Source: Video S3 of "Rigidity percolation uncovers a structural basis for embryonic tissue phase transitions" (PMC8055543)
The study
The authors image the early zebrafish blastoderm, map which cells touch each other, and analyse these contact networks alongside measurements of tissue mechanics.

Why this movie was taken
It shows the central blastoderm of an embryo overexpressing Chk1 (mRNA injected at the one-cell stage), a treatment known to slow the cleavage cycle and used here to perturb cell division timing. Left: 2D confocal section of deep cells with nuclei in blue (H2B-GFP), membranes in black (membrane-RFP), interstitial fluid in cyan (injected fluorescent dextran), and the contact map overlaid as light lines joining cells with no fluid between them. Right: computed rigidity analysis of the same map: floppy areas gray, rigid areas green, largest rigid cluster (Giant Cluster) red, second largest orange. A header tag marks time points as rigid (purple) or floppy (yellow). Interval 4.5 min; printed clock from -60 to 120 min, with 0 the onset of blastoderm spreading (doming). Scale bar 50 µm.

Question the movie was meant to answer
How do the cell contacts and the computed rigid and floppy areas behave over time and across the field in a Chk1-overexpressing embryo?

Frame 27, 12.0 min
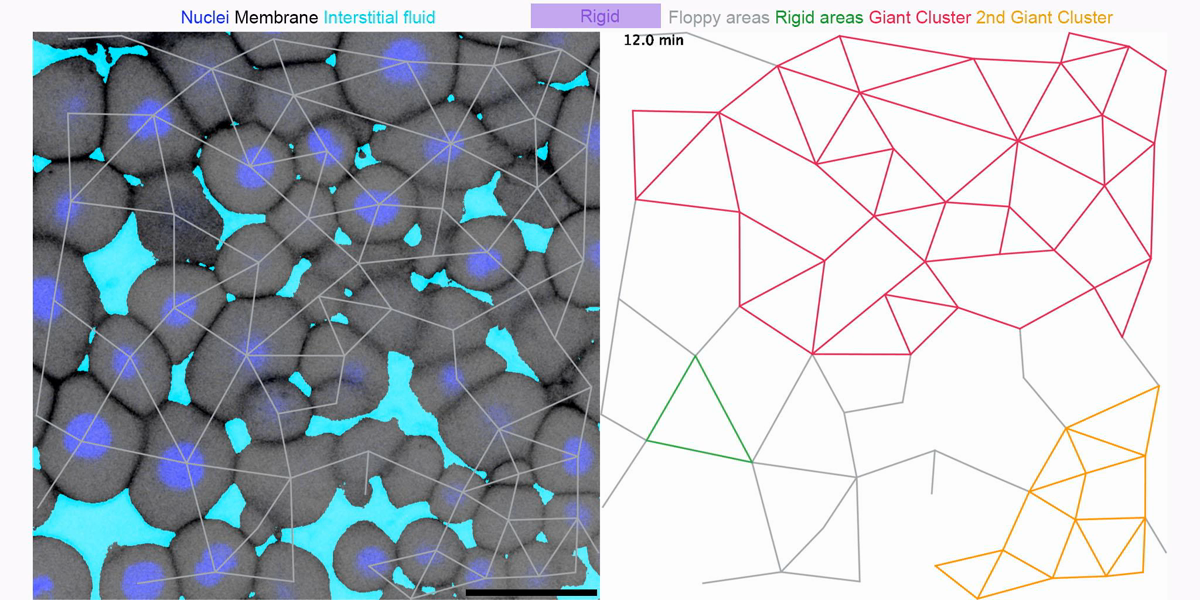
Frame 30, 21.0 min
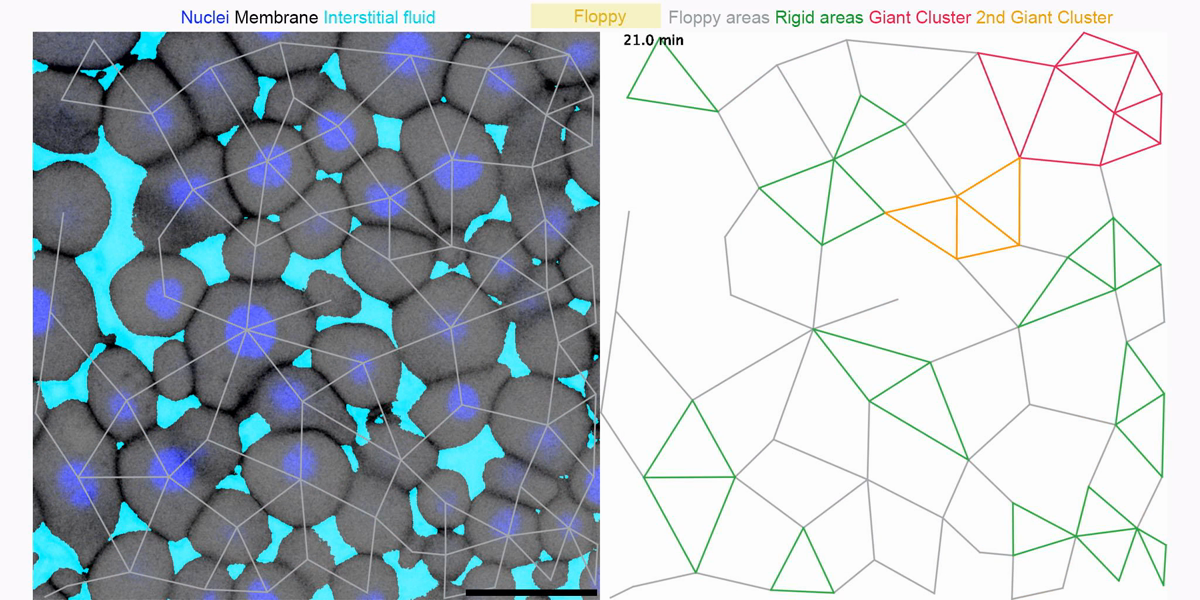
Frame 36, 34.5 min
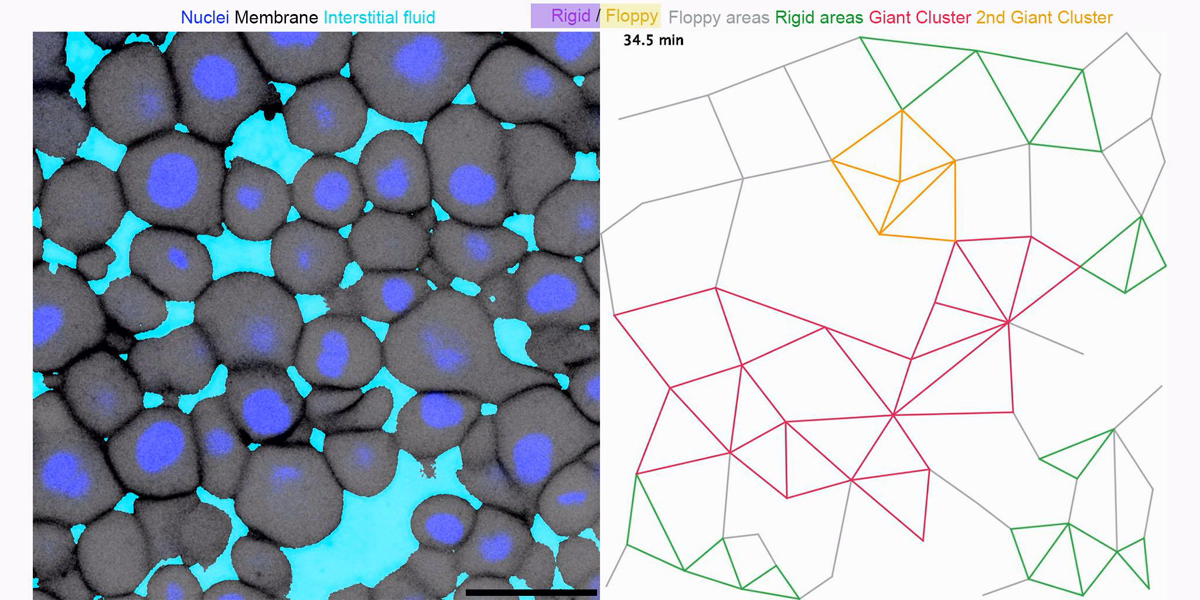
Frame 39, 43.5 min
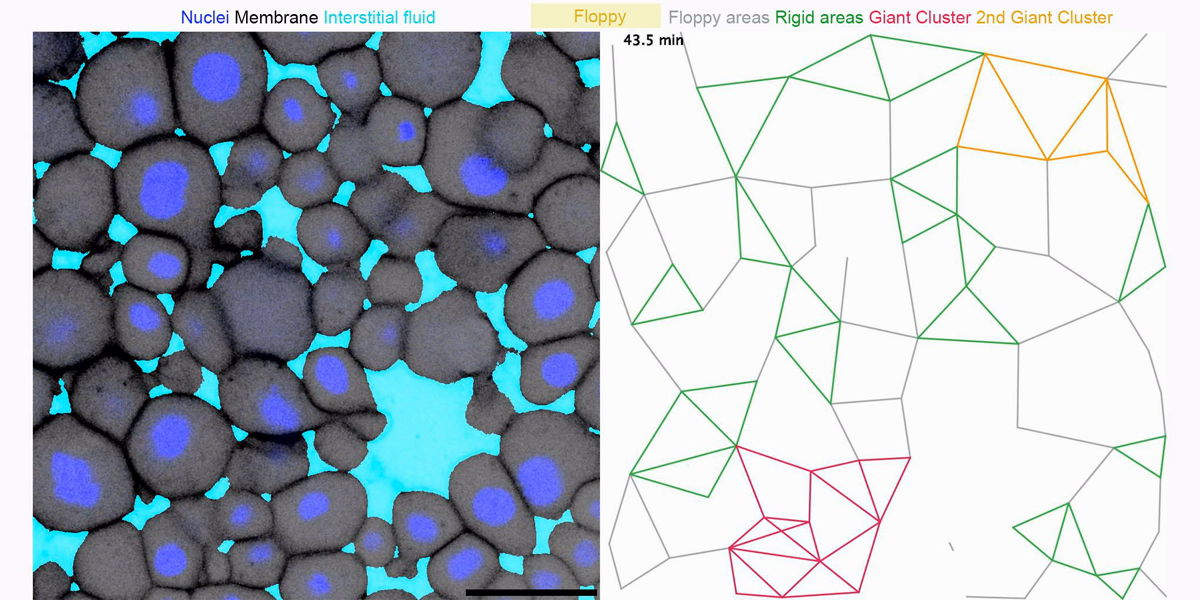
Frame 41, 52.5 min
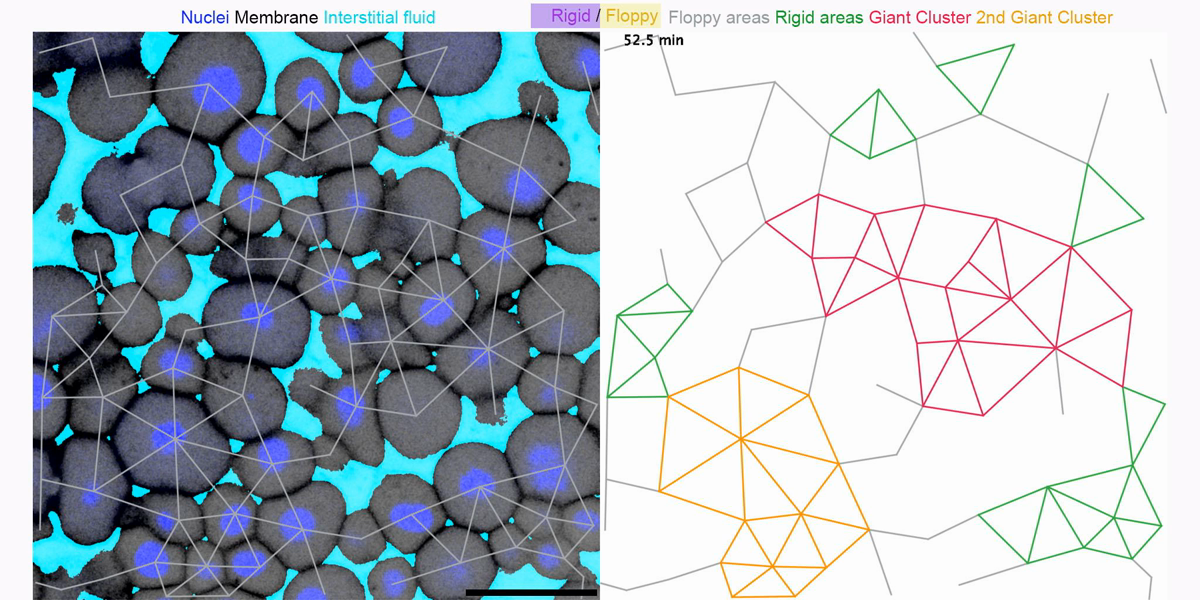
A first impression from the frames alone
Cells sort into a lasting small-cell domain and a large-cell domain, and rigidity follows the small-cell domain. Seen: small cells already group in one corner at 12 min. By 70.5-111 min the same region is a dense patch of much smaller cells, while large cells persist on the opposite side. The late Giant Cluster lies mainly in that patch. Established: mRNA injected at the one-cell stage can be inherited unevenly, and Chk1 slows cleavage. Inference: the embryo may be a dose mosaic in which low-Chk1 clones divide more and re-knit. The 'Chk1 embryo' would then contain two tissues with different timing, and its prolonged fluctuation could come from their mixture rather than from uniformly slow division. Counterevidence: a block of larger cells is also triangulated at 111-120 min.

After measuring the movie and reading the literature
Small, faintly labelled cells briefly form a patch
In one fish embryo given extra Chk1 message, small cells form a patch in one corner late on, clearly in two of five late images, and that corner is also fainter in an injected membrane label, which fits but does not prove an uneven dose.

The cause proposed by the reader, a mosaic of Chk1 dose, cannot be settled here: Chk1 level, 3D volume and division counts are absent, there is one Chk1 embryo, and the second injected reporter (H2B-GFP) is lower in the corner in only 3 of 15 testable images.

What is seen is narrower than claimed. In sections through nuclei, cells in the bottom-right corner are smaller than elsewhere in 2 of 5 late images (88.5 and 97.5 min), with the other three in the same direction, and in 0 of 8 earlier testable ones. Only the 97.5 min image survives correction for repeated testing. The wild-type movie gives 1 of 14 by the same test. So the patch is real but brief, and it does not persist from 12 min. The corner's cell count doubles between 57 and 75 min and cells cannot be followed across that gap, so division, inflow and focal shift are not separated, and "sorting" is untested.

Rigidity does not simply follow small cells. The corner holds 45-70% of the Giant Cluster in 5 of 5 late maps, but the larger-celled bottom-left is 88-98% rigid in the same five; at 111-120 min it is merely counted as the second cluster.

The movie offers one indirect test. Membrane-RFP and chk1 mRNA were both injected at the one-cell stage; if mixed, the label reports dose. The corner is dimmer in 17 of 17 images, including those before any measurable size difference. Late, larger cells carry more label in 5 of 5 images after linear position is removed, 3 of 5 after a curved one. Domains drawn from the label alone contain smaller cells in 2 of 5 late images, 0 of 8 earlier and 0 of 12 wild-type. The label falls as a step in 4 of 5 late images, and nuclear edges are not blurred in the corner.

Against this, the wild-type embryo also has a label gradient, weaker and of opposite sign, in 13 of 14 images. Early gradients are mostly smooth, size-matched corner cells are also dim, and dextran is too saturated to serve as a control. An optical gradient with a chance patch, ordinary asynchronous lineages, or dilution by division remain open.

The paper shows more variable cell size, patchy division and connectivity (Fig 5, S5), with size plots ending at 60 min. I found no small-cell domain or dose mosaic in the parts read. The value is a caveat: dose unevenness should be measured before all heterogeneity is credited to lost synchrony.

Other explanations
(a) Ordinary asynchronous lineages under even Chk1, with movement or a focal shift bringing small cells into view (about 25%). For: paper reports patchy division and high size variation; patch is brief; unmatched gap at 57-75 min; pre-57 min RFP does not forecast size (0 of 8). Against: does not predict the late size-RFP link. (b) Optical gradient (scatter, tilt) plus a chance small-cell corner (about 20%). For: smooth early slope; WT slope in 13 of 14 images; BR dim even at matched size (48 vs 73). Against: larger fold, late step, no loss of nuclear sharpness in 15 of 15; scatter without blur is not excluded because dextran display is saturated. (c) Dilution of label by extra division at even dose (about 15%). For: would give the same late size-RFP link. Against: deficit precedes measurable size difference; geometry gives only about 1.26 fold per division. (d) Off-centre cuts alone: weakened, since the late difference holds in nucleated sections and in nuclear area in 3 of 5 late images, but 3D is untested. (e) Active sorting by size: no evidence. (f) Rigidity set by small size: not supported, 5 of 5 late maps have a rigid larger-celled bottom-left.

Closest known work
PMC8055543 (opened, in part) is nearest: same movie, heterogeneity credited to lost synchrony; left as new are the late small-cell corner and its match to faint label. PMC3131289 (opened, passages): untreated medaka with asynchronous, unequal cleavage and diverging cell volumes; no mRNA dose or rigidity. PMC13680386 (opened, passages): zebrafish cycles 10-12 asynchronous with chaotic local patterns; no Chk1 or size patch. PMC5505860 (opened, passages): in Xenopus, blocking Chk1 with a kinase-dead form, with replication factors, alters division number per blastomere, so Chk1 level can change division count; no patches. PMC10433388 and PMC13278970 (openings only): mosaicism in Cre mRNA work; tissue rigidity patterns. Uneven inheritance of injected mRNA is general knowledge.

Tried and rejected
Two segmentation settings cut around nuclei; the third passed by eye. Moran's I on all profiles: 0 of 17 significant. Dextran as optical control: display saturated. H2B as second dose reporter: BR lower in 3 of 15. Tracking over 57-75 min failed. RFP-defined domains do not differ in size before 60 min, 0 of 8. Rigidity by cell size not supported. My first draft called the patch-label match by eye and gave dose mosaic 50%; measured, it holds in 2 of 5, so I lowered it.

